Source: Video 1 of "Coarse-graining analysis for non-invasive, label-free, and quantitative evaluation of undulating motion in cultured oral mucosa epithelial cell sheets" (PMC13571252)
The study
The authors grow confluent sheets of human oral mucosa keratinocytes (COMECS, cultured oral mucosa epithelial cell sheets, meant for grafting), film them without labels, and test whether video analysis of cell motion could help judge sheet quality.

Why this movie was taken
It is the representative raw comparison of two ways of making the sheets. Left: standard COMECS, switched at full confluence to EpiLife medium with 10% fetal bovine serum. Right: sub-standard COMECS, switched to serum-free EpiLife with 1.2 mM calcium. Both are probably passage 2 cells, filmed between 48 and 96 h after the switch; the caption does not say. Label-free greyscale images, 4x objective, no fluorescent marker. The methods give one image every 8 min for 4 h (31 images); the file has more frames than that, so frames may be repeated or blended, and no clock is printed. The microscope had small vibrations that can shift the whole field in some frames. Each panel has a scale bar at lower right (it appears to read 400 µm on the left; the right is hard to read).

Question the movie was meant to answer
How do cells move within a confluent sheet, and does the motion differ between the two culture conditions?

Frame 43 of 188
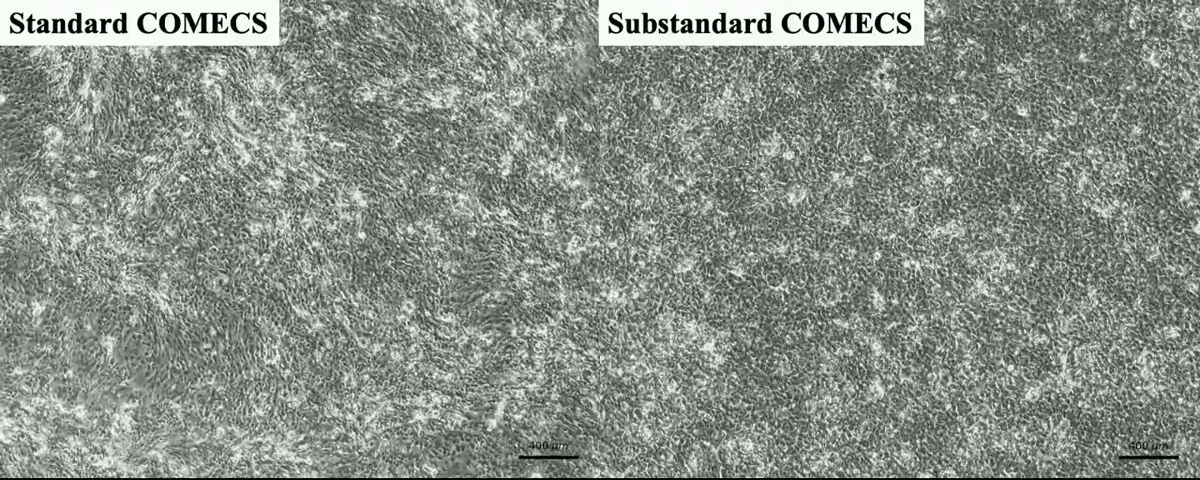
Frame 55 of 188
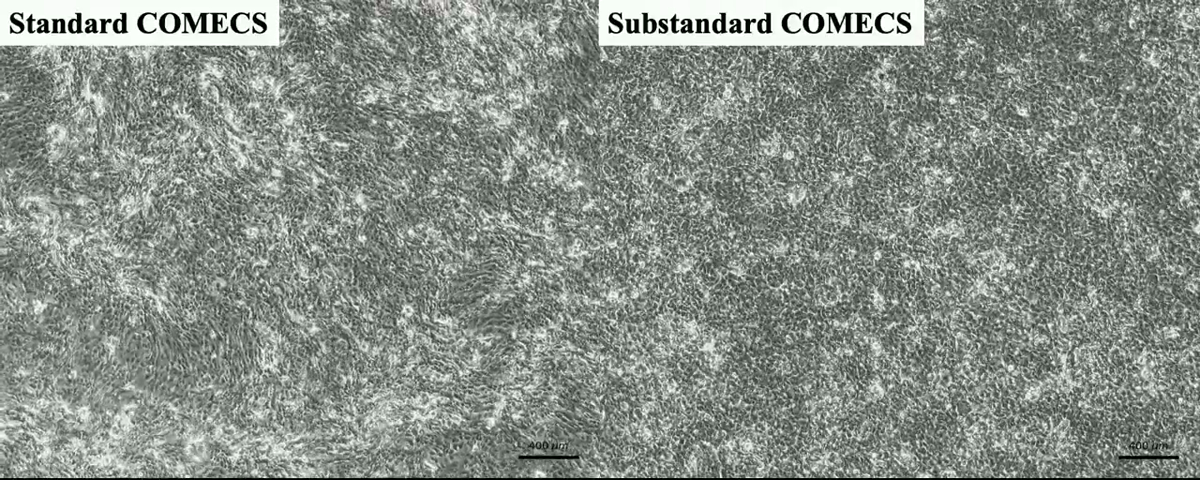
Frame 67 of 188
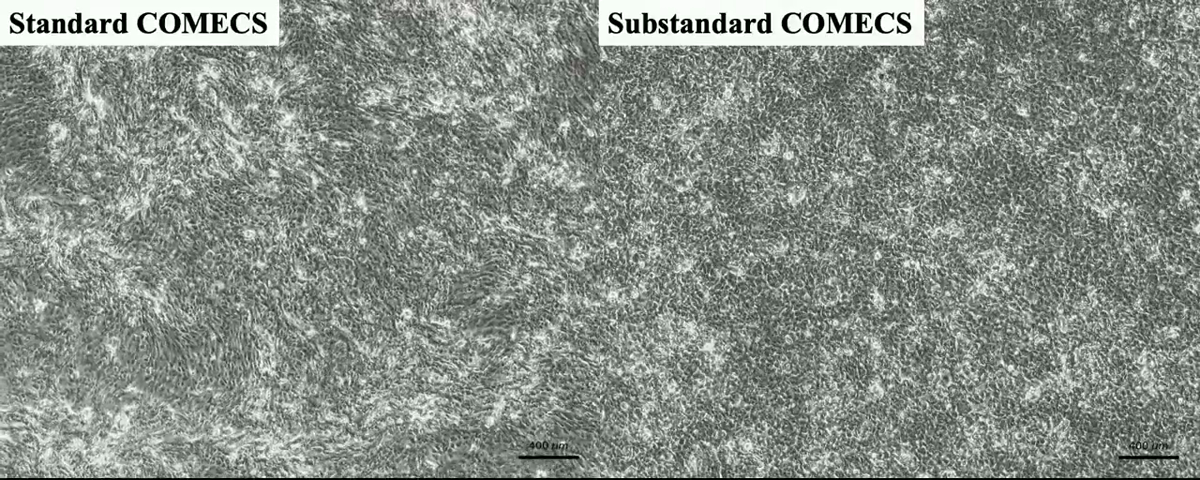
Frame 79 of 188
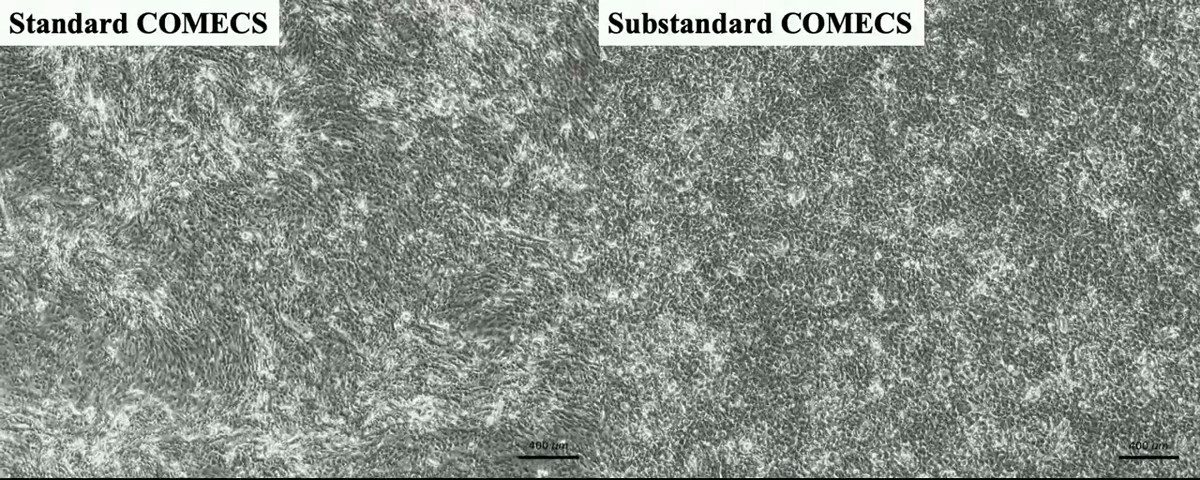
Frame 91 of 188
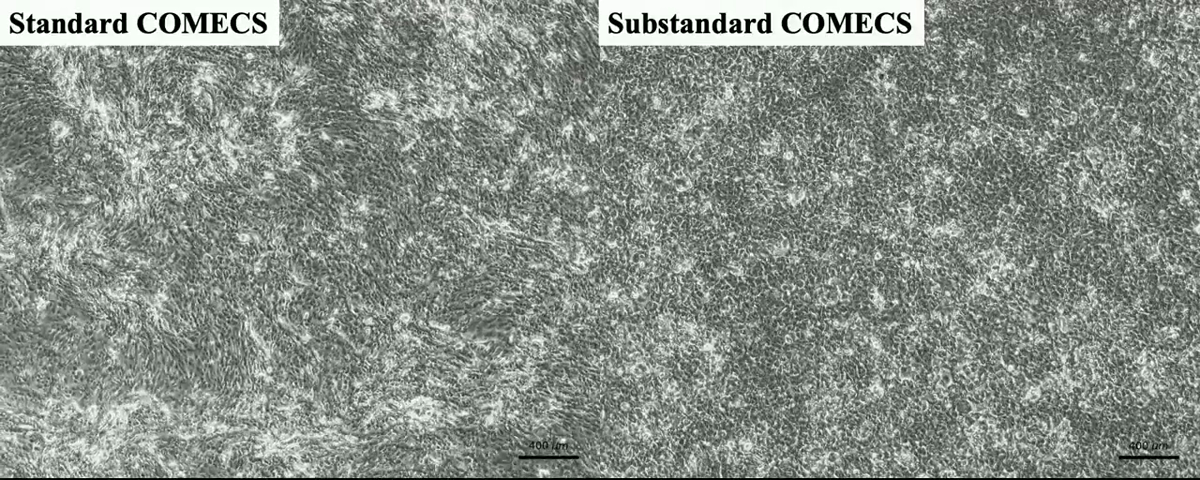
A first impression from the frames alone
Two spreading domains feed a bright seam between them: a source-sink-source layout about 2 mm across. The frames show a darker, smoother patch of keratinocytes at the upper left edge and a second one growing in the upper middle. Between them a bright, disordered region sharpens into a vertical column, clear from about frame 91. My notes record left-edge cells moving inward and cells of the old diagonal streak moving left and down, so the column lies where two streams meet. In a confluent sheet, flow out of two domains must crowd the cells between them. The inference is that the standard sheet organises itself into alternating thinning and thickening zones on a millimetre scale, which would make a graft uneven in thickness. The notes mention the convergence but not the pairing of sources or its length scale.

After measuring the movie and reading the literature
Bright zones in one graft sheet mark crowding
In one filmed sheet of human mouth-lining cells, patches darkened where the sheet spread and brightened where cells were pushed together, so the bright band picked out by the first reader really is a crowding zone between two spreading patches, but one of those patches stopped spreading after about two hours and there is no regular spacing.

Three tests the claim needs could not be run: thickness or nuclear density in the same field, a second standard field, and a reliable cell count. So uneven graft thickness is unproven, and everything below concerns one sheet, one field and one seam.

The first reader saw a bright column form between two darker patches, and proposed that two spreading domains push cells into a seam. The movie holds 31 real images. I measured motion between successive ones by image velocimetry and followed patches of sheet over four hours.

The core observation stands. Early on, cells left of the seam move right and cells to its right move left. Material that ends in the seam shrinks to 58% of its area, while the upper-middle domain grows to 169%. Odd and even steps agree (r 0.99), and the method neither misses an imposed flow nor invents divergence from brightness changes. The serum-free sheet hardly deforms.

The stronger result was not in the claim. Brightness change in moving material follows area change (r about -0.9). In 0.5 mm tiles with clear strain, 19 of 19 changed as predicted; over all tiles 31 of 40 did, the nine exceptions being weakly strained. Matched random maps never came near this (5000 trials), and neither starting brightness nor sharpness explains it. Bright cells were not simply carried in.

Several parts of the interpretation fail or stay open. The left patch spreads for only about two hours, reaching 146% and returning to 109%. The two sources lie about 2 mm apart, but that is one pair, one of them cut by the image edge; divergence decorrelates within 0.5-0.7 mm with no repeat, and the strongest sink lies elsewhere, along the bottom. My blob count did not rise with crowding as it should, and expanded patches became slightly less sharp. The count is insensitive, yet cells moving between layers, or height change, remain possible. A slow oscillation is hinted at by late reversal but only 17 of 40 tiles reversed between halves.

The source paper measures speed and directional agreement, not divergence or brightness, in its text and Figs S1, S2, S3 and S5; its main figures could not be opened. Serum-driven flow that thickens HaCaT sheets where cells converge is already published. What is left is a case in oral graft sheets and a label-free trace of crowding, awaiting more fields and confocal thickness.

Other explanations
1) Bright cells merely carried into the column. Against: final brightness vs carried starting brightness r 0.05, R2 0.00; strain alone R2 0.67. About 3%.
2) Velocimetry artefact of brightness change. Against: false divergence 0.002/h vs up to about 0.3/h measured. About 1%.
3) Regression to the mean (bright patches later expand, r +0.31). Against: partial r given starting brightness still -0.91. About 1%.
4) Stage drift or vibration. A uniform shift has no divergence; the steady mean V of about +0.9 px/step was not removed. About 1%.
5) Focus or sheet height. Tested with a sharpness index: sharpness vs brightness change r 0.13, and the brightness-strain link given sharpness is -0.93. But sharpness did vary with strain (-0.35), so height change is not excluded. About 15% as contributor.
6) Layers sliding or cells moving between layers: only the visible layer is tracked; the unchanged blob density leans this way but the count is insensitive. About 25% as contributor.
7) Stable source-sink-source pattern with a set 2 mm spacing. Against: left source ends, no periodic peak, and the stronger sink is a bottom band (cumulative log strain -0.92 vs -0.63 for the seam box) outside the row. Under 5%.
8) Slow oscillation. For: 40-min strain maps five blocks apart correlate -0.38; Eulerian -0.29, phase-randomised p 0.008. Against: first-half and second-half strain correlate +0.09 to +0.24 in tiles; only 17 of 40 tiles reverse sign, 7 of 15 among strong ones, 0 of 7 in larger tiles. Not supported as a field-wide rule.

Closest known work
Nearest: PMC9371707 (opened, passages read): serum-activated quiescent HaCaT monolayers; flow from edges to centre raises density and calculated thickness at the centre (10 µm vs 3 µm at edges). Same: serum-driven keratinocyte flow makes crowded and thinned zones. Differs: cell line, one well-wide flow, nuclear label. Left as new here: an interior mosaic in a primary oral graft sheet, and its label-free brightness trace, in one field.
PMC6131553 (opened, passages read): serum restimulation gives collective migration with correlation lengths of several mm in confluent keratinocytes; the passages read do not map divergence or brightness.
PMC8128884 (opened, passages read): optical flow speed of oral keratinocytes in sub-confluent culture.
PMC6697349 (Sustained oscillations of epithelial cell sheets): tried, not in the open collection; title seen only in a reference list.
PMC7075903 (abstract only): model of velocity correlations and swirl-like motion in confluent monolayers.
PMC6904747 (abstract only): keratinocyte motion as a stem-cell quality measure.

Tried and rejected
Cell spacing by spectral wavelength (r -0.09) and dark-blob counts: the passive-warp calibration gave only -0.11 to -0.23 against an ideal -1, so neither is a usable density measure. Passive warping of image 0 to image 30 keeps pattern correlation 0.18 (unwarped 0.00; 0.53 over 5 steps), so four-hour strain rests on chained short steps. Regular spacing: rejected. Field-wide strain reversal: not supported by tile counts. Focus as sole cause: not supported. Video 2 as replicate: same recording. My first reading that a single still shows recent compression is withdrawn: starting brightness also matters (R2 0.67 for strain alone, 0.83 for both).

